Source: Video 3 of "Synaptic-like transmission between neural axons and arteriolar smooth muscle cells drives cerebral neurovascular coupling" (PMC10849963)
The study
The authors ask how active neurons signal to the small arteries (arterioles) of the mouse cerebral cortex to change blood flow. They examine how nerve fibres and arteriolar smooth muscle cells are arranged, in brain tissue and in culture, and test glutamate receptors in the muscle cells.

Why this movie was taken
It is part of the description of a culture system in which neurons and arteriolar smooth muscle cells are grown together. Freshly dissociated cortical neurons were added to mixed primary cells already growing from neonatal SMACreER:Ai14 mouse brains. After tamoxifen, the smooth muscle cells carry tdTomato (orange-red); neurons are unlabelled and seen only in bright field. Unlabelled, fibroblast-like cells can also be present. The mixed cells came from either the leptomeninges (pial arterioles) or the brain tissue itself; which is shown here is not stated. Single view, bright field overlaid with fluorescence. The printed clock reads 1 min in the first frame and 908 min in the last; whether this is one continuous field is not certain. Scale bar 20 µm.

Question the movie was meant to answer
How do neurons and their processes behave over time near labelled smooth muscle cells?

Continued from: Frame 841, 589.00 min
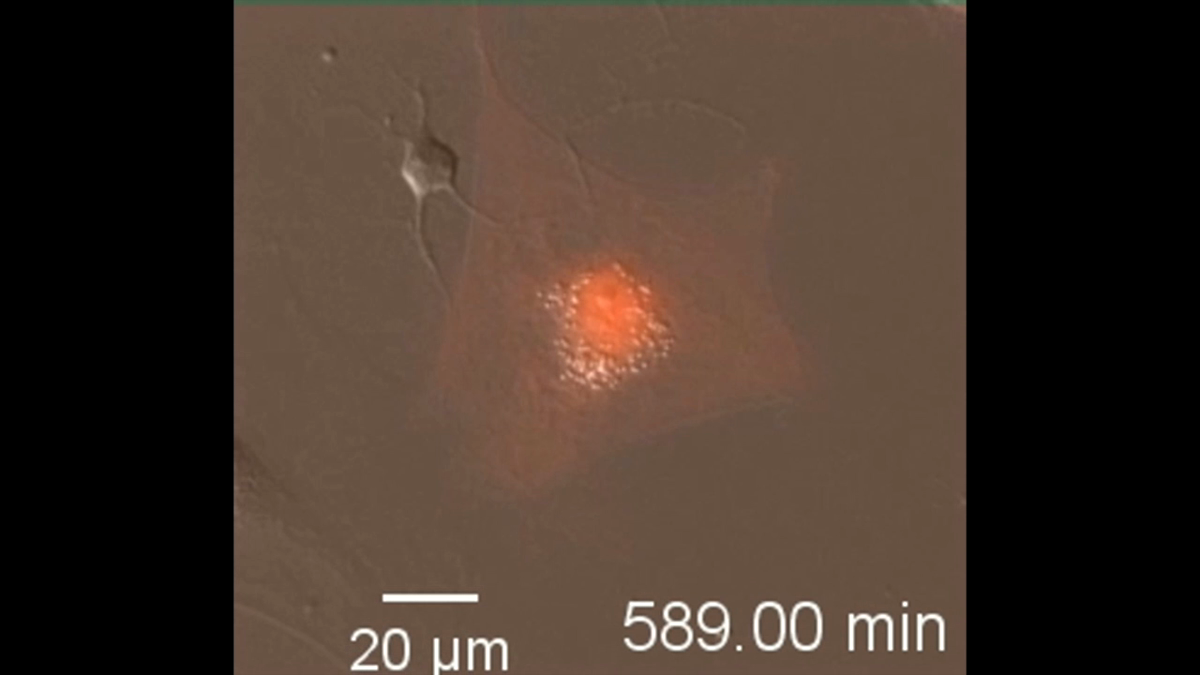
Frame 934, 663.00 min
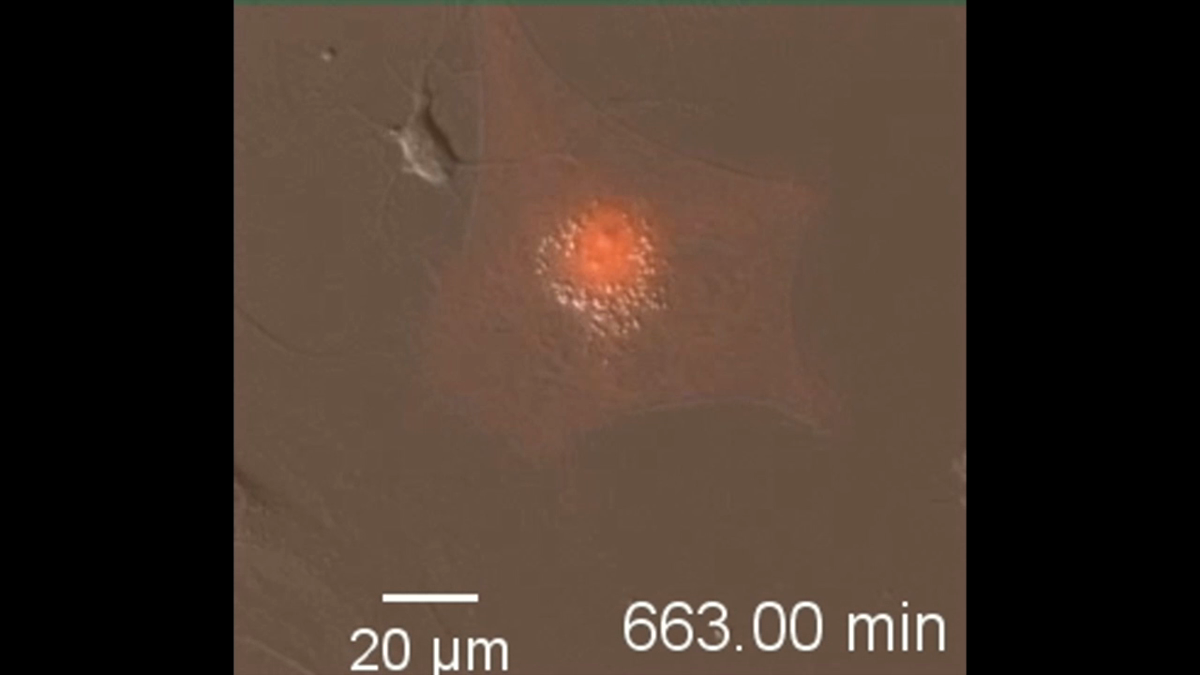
The smooth muscle cell resumes moving its body, while a long link forms between the neuron and a strand at the muscle's margin. The tdTomato-bright nuclear region travels about 13 µm toward the base of the arm beside the neuron, and the granules again trail behind it. The opposite foot shrinks to a short strand, and two flank corners spread outward by several micrometres. This probably reflects rear adhesion release and actomyosin pulling the body forward, with protrusion continuing at several corners.

Between 591 and 596 min the muscle-facing neurite swings sideways, and a fine line continues from it across the sheet to the kinked strand present at 589 min, making a T-junction about 30 µm from the soma. This repeats the shorter link at 431–459 min. Neurites in other cultures can advance 2–3 µm/min (PMC5741660), so rapid growth could just account for the line, but a pre-existing fibre that adhered is equally possible. The strand joins the unlabelled fibre on the substrate beyond the muscle, so the far attachment need not be to muscle. By 663 min the link is a nearly straight process of about 25 µm, perhaps tightened as the soma narrows. The thicker process I read as a hint of bias shortens by 601 min and fades. Overlap has lasted over an hour, but fine far-side processes remain, and transmission is untested.

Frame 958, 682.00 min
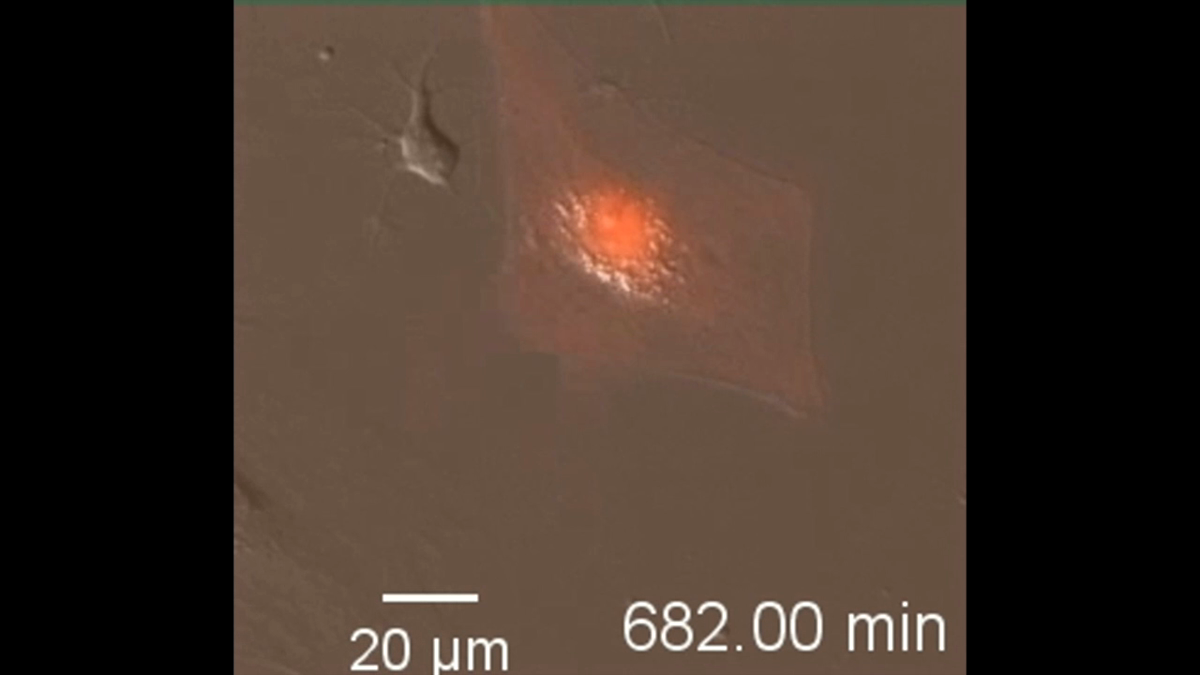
The neuron gives up its process across the muscle sheet, and the smooth muscle cell then retracts its trailing side abruptly. The 25 µm link is already shorter by 670 min, a stub at the sheet's margin by 673 min, and all but gone by about 680 min. Shortening back toward the soma supports its being a neurite, but the sustained overlap I inferred at 663 min did not last. Retractions of 15–20 µm are part of ordinary growth-cone cycles in cultured neurons (PMC5741660), so the loss need not be a response to muscle. Contact is not wholly lost: from about 670 to 680 min a fine, curved branch from a far-side process touches the edge of the muscle's arm.

The muscle's foot strand fades and its rear creeps inward until 680 min. By 682 min the corner on that side has pulled in by 15–20 µm, though stale compression blocks may exaggerate the suddenness. Adhesions there probably gave way under actomyosin tension, letting the sheet recoil. The nuclear region advances about 5 µm, nearly half of it in the last few minutes, while granules pack into a band facing the withdrawn side.

The opposite corners hold and the edge between them straightens, which fits local rear release better than whole-cell contraction. The neurite went first, so sheet recoil did not remove it, and nothing shows it triggered the retraction.

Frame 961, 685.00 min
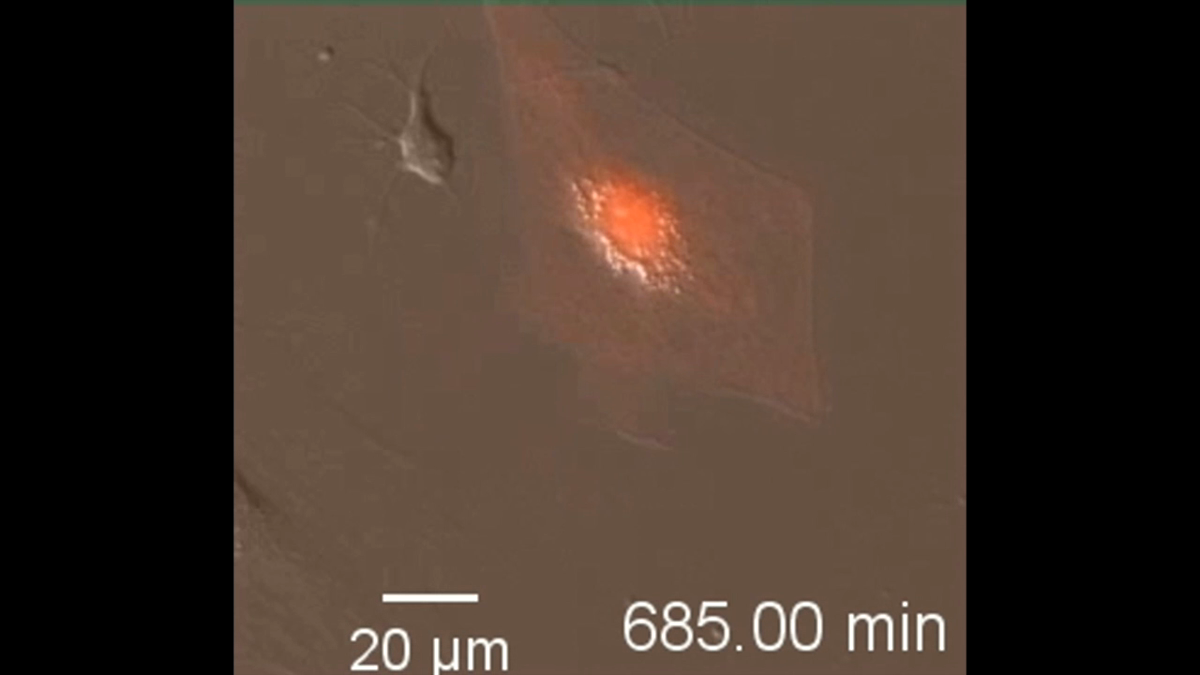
The smooth muscle cell shifts its body quickly away from the neuron and the withdrawn side. The tdTomato-bright nuclear region moves about 4 µm in 3 min, against about 5 µm in the previous 19 min, and the granules behind it pack more tightly. The far corners stay put, so the body is probably being drawn toward the remaining adhesions by actomyosin now that the rear holds less firmly. The margin facing the neuron also becomes less sharp and slopes inward lower down.

A curved, ruffle-like lip now stands roughly 12 µm beyond the edge I traced at 682 min. At 680 min this edge was crisp and the ground beyond it looked bare, so a rapid new protrusion, perhaps a ruffle thrown out as the body contracts, is likelier than old sheet left attached. Compression around it keeps this uncertain, and the withdrawal of the neighbouring corner still stands.

The neuron barely moves and keeps its fine far-side processes. No process now reaches the muscle, so the two cells are visibly apart.

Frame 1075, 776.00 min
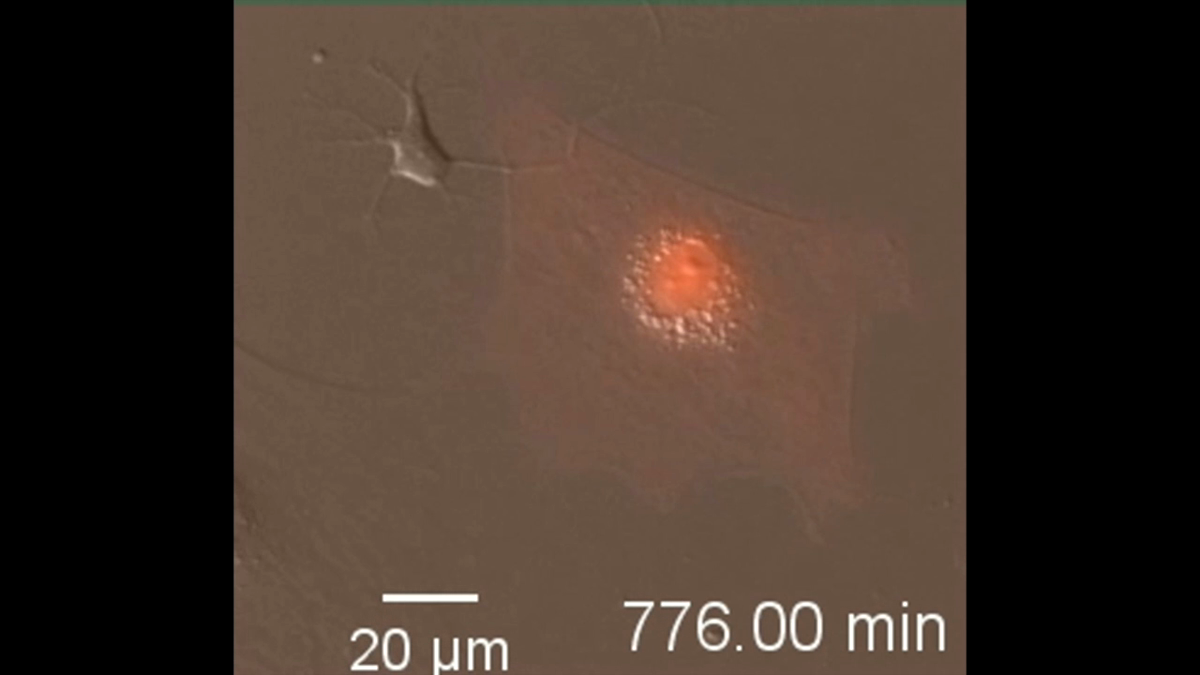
The neuron quickly re-establishes contact with the muscle cell, so the separation at 685 min was temporary. By 699 min a thin neurite about 11 µm long touches the sheet's margin. A curved branch of a far-side process also touches the arm's edge around 707–709 min and is seen again, fainter, later. The first neurite stays at the margin until about 738 min, then advances over the sheet until, at 776 min, it runs nearly straight for about 25 µm and its tip meets a short strand at the muscle's other margin. Overall it gains about 11 µm per hour, which fits growth-cone-driven extension, although a moving sheet could also be towing it. The strand again connects with the substrate fibre beyond the muscle. Other far-side processes also stand out and branch, so growth is not confined to the muscle.

Meanwhile, the smooth muscle cell withdraws its long arm beside the neuron: it narrows from 716 min and has shortened to a corner by 752 min. The tdTomato-bright nuclear region moves about 17 µm away from the neuron, and the sheet spreads into broad corners and lobes on that far side. Protrusion there and arm release probably redistribute tension, and the granules loosen into a fuller ring. The neuron-facing margin largely holds, allowing overlap despite the body's departure; signalling remains untested.

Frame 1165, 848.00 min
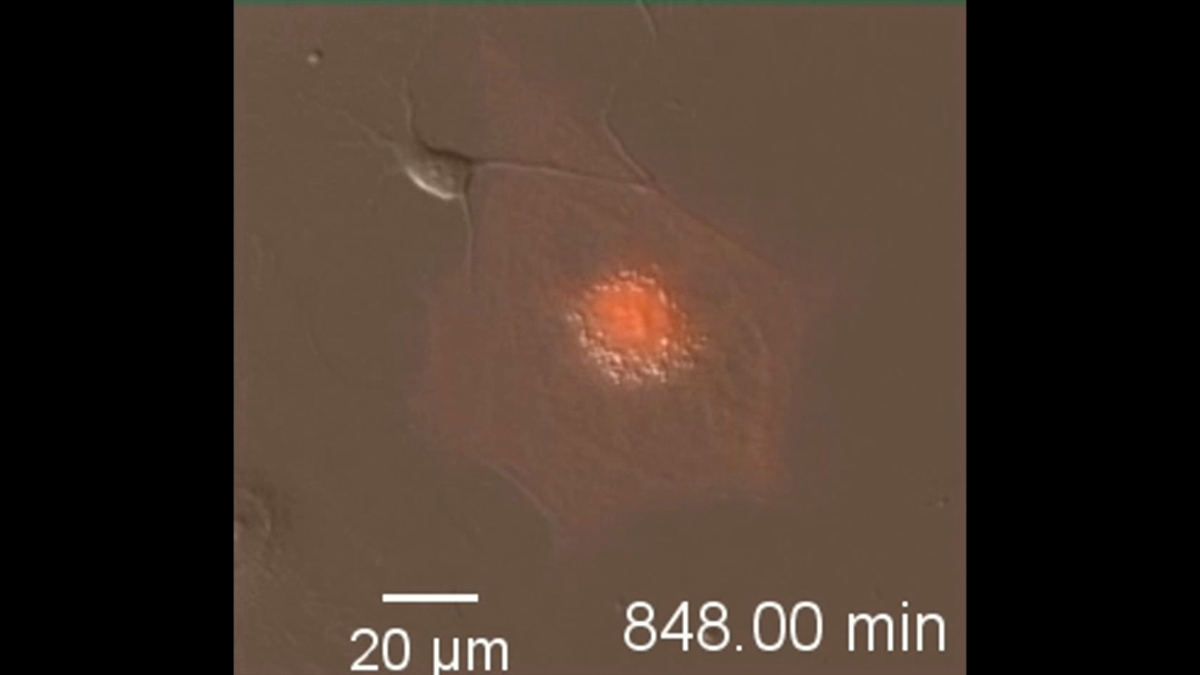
The neuron's long process is carried or grows further across the muscle while staying joined to the same strand. It lengthens from about 25 to nearly 40 µm, but its tip does not reach a new target: the junction with the strand, present from the start of this interval, moves some 17 µm outward along the muscle's margin, and the neurite lengthens with it. Because the distal end moves as a fixed junction rather than as a free growth cone, towing by the sheet's edge is at least as likely as advance of the tip. A short process on the muscle-facing side of the soma, lengthening from 812 min, reaches about 18 µm toward the sheet's near margin. The soma elongates and shifts up to 7 µm toward the muscle by 836 min, with about 5 µm remaining at 848 min, and some far-side processes fade. It is the clearest bias toward muscle so far, but the strand may be neuronal, muscle edge, matrix or another cell's process.

The smooth muscle cell reverses direction. Its tdTomato-bright nuclear region moves about 14 µm, fastest after 836 min and increasingly toward the neuron's side, as that margin spreads, the opposite one retracts and an arm regrows past the soma. The granules do not trail clearly this time. This probably reflects shifting protrusion and adhesion; nothing shows that the neuron caused it.

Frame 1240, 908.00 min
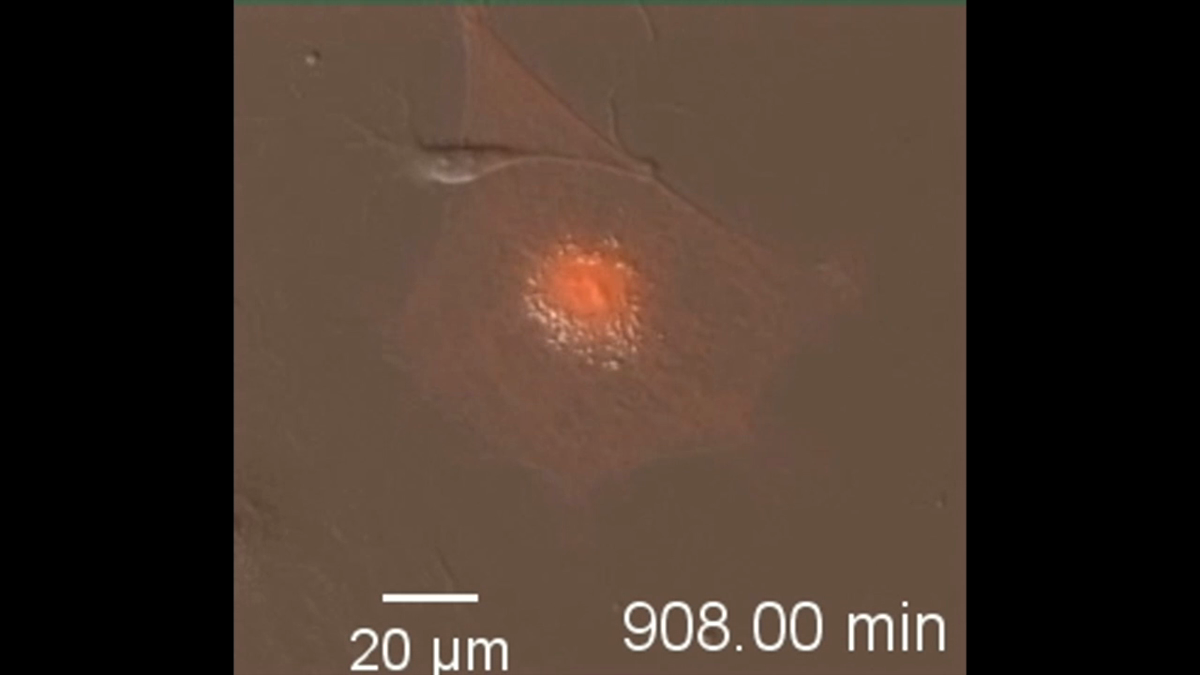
The neuron and its long attachment move back and then forward together, so the soma is not simply reeled in toward a fixed anchor. From 848 to 889 min the soma drifts back about 6 µm, cancelling its earlier advance, and the neurite's junction with the strand moves back by a similar amount. After 889 min the soma travels almost 9 µm toward the muscle and flattens into a spindle; the junction moves outward about 5 µm in the same direction, so the neurite shortens by only about 4 µm. From about 860 min the neurite also bows by 3–4 µm, where a process held taut between two anchors would be straight. Some traction is possible, but lateral adhesion to the sheet and carriage by local sheet movement are also needed or may suffice. The muscle's nuclear region moves the opposite way, so the muscle body is not the tow. Far-side branches fade, and the second neurite I counted toward the bias shrinks by 857 min and is lost, so only the long contact supports it.

The smooth muscle cell shifts its nuclear region about 12 µm toward the neuron's side, mostly by 879 min. Its arm past the soma lengthens to the field's edge and straightens, probably under actomyosin tension, while a far flank ruffles outward. The contact outlasts all earlier ones, but whether it is synaptic, or even anchored to muscle, remains untested.

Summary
In the brain, arteriolar smooth muscle sets local blood flow. In this culture it behaves as a motile, spread cell whose probable actin protrusion, adhesion turnover and actomyosin tension keep redrawing the surface available to a young neuron. At 1 min the two cells are visibly apart. The muscle's tdTomato-bearing sheet, rather than the neuron, closes most of the gap by 128 min, then partly withdraws and repolarises (150–358 min). It explores nearly in place at 473–589 min and pulls back one side around 682 min.

The neuron's soma stays within a few micrometres for most of the movie while neurites extend, bend and shorten over the sheet. Twice, at 431–459 and about 596–670 min, a process links to a kinked strand at the muscle's margin and lets go. A new neurite touches the sheet by 699 min, meets such a strand by about 776 min, lengthens to nearly 40 µm by 848 min and persists. In the last 20 min the soma moves almost 9 µm along this link, with the far junction moving the same way. Contact thus arises from two moving cells, and becomes durable only late.

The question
Partly answered. The neuron repeatedly places fine processes on or close to the labelled muscle cell, loses several, and finally keeps one for about three and a half hours (699–908 min). The 1, 267, 473, 685 and 908 min frames show separation, a short overlapping neurite, a bent one, separation again and the long contact. An unlabelled fibre fixed on the substrate throughout indicates a single continuous field. A bias toward muscle is suggested only late, when far-side branches fade, and it is weakened because the long neurite joins a strand connected with that fibre. Neurites also grew into open space, and muscle motion created many encounters. One neuron, with no comparison partner, cannot establish preference. The movie's title card calls this the formation of a junction, but overlap does not show adhesion, synapses or glutamate signalling, and no neuron-evoked contraction can be identified. In other cultures, axons touching immature astrocytes cluster synaptic vesicles without reliable synaptic currents (PMC8978633), so contact and transmission must be tested separately.

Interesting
The neuron may be gripping the strand and fibre rather than muscle. The fibre is there before the sheet arrives, and three separate links end at a strand connected with it. It could be matrix, another neurite, or a trail: migrating fibroblasts leave membranous tracks that stay on the substrate for days (PMC10431708). I am fairly confident of the recurrence, not of the identity. Sparse neuronal and membrane labels with matrix staining, then electron microscopy of the same site, would identify it.

The soma's late move resembles somal translocation, but the far junction moves outward about 5 µm with it, the neurite shortens only about 4 µm and is bowed, and an earlier advance of the soma was fully reversed. Traction and carriage by the local sheet are both possible. Cutting the neurite by laser would separate them, as only traction predicts that the soma stops; tracking the sheet's membrane would show carriage.

The muscle's granules pack behind the nuclear region during one journey (622–699 min), but they stay denser on one side through most of the movie, and do not clearly trail during the fast reversal near 848 min. A link to polarity is therefore weak, and oblique contrast may exaggerate the one-sidedness. Imaging lysosome, lipid, Golgi and microtubule markers would test this.

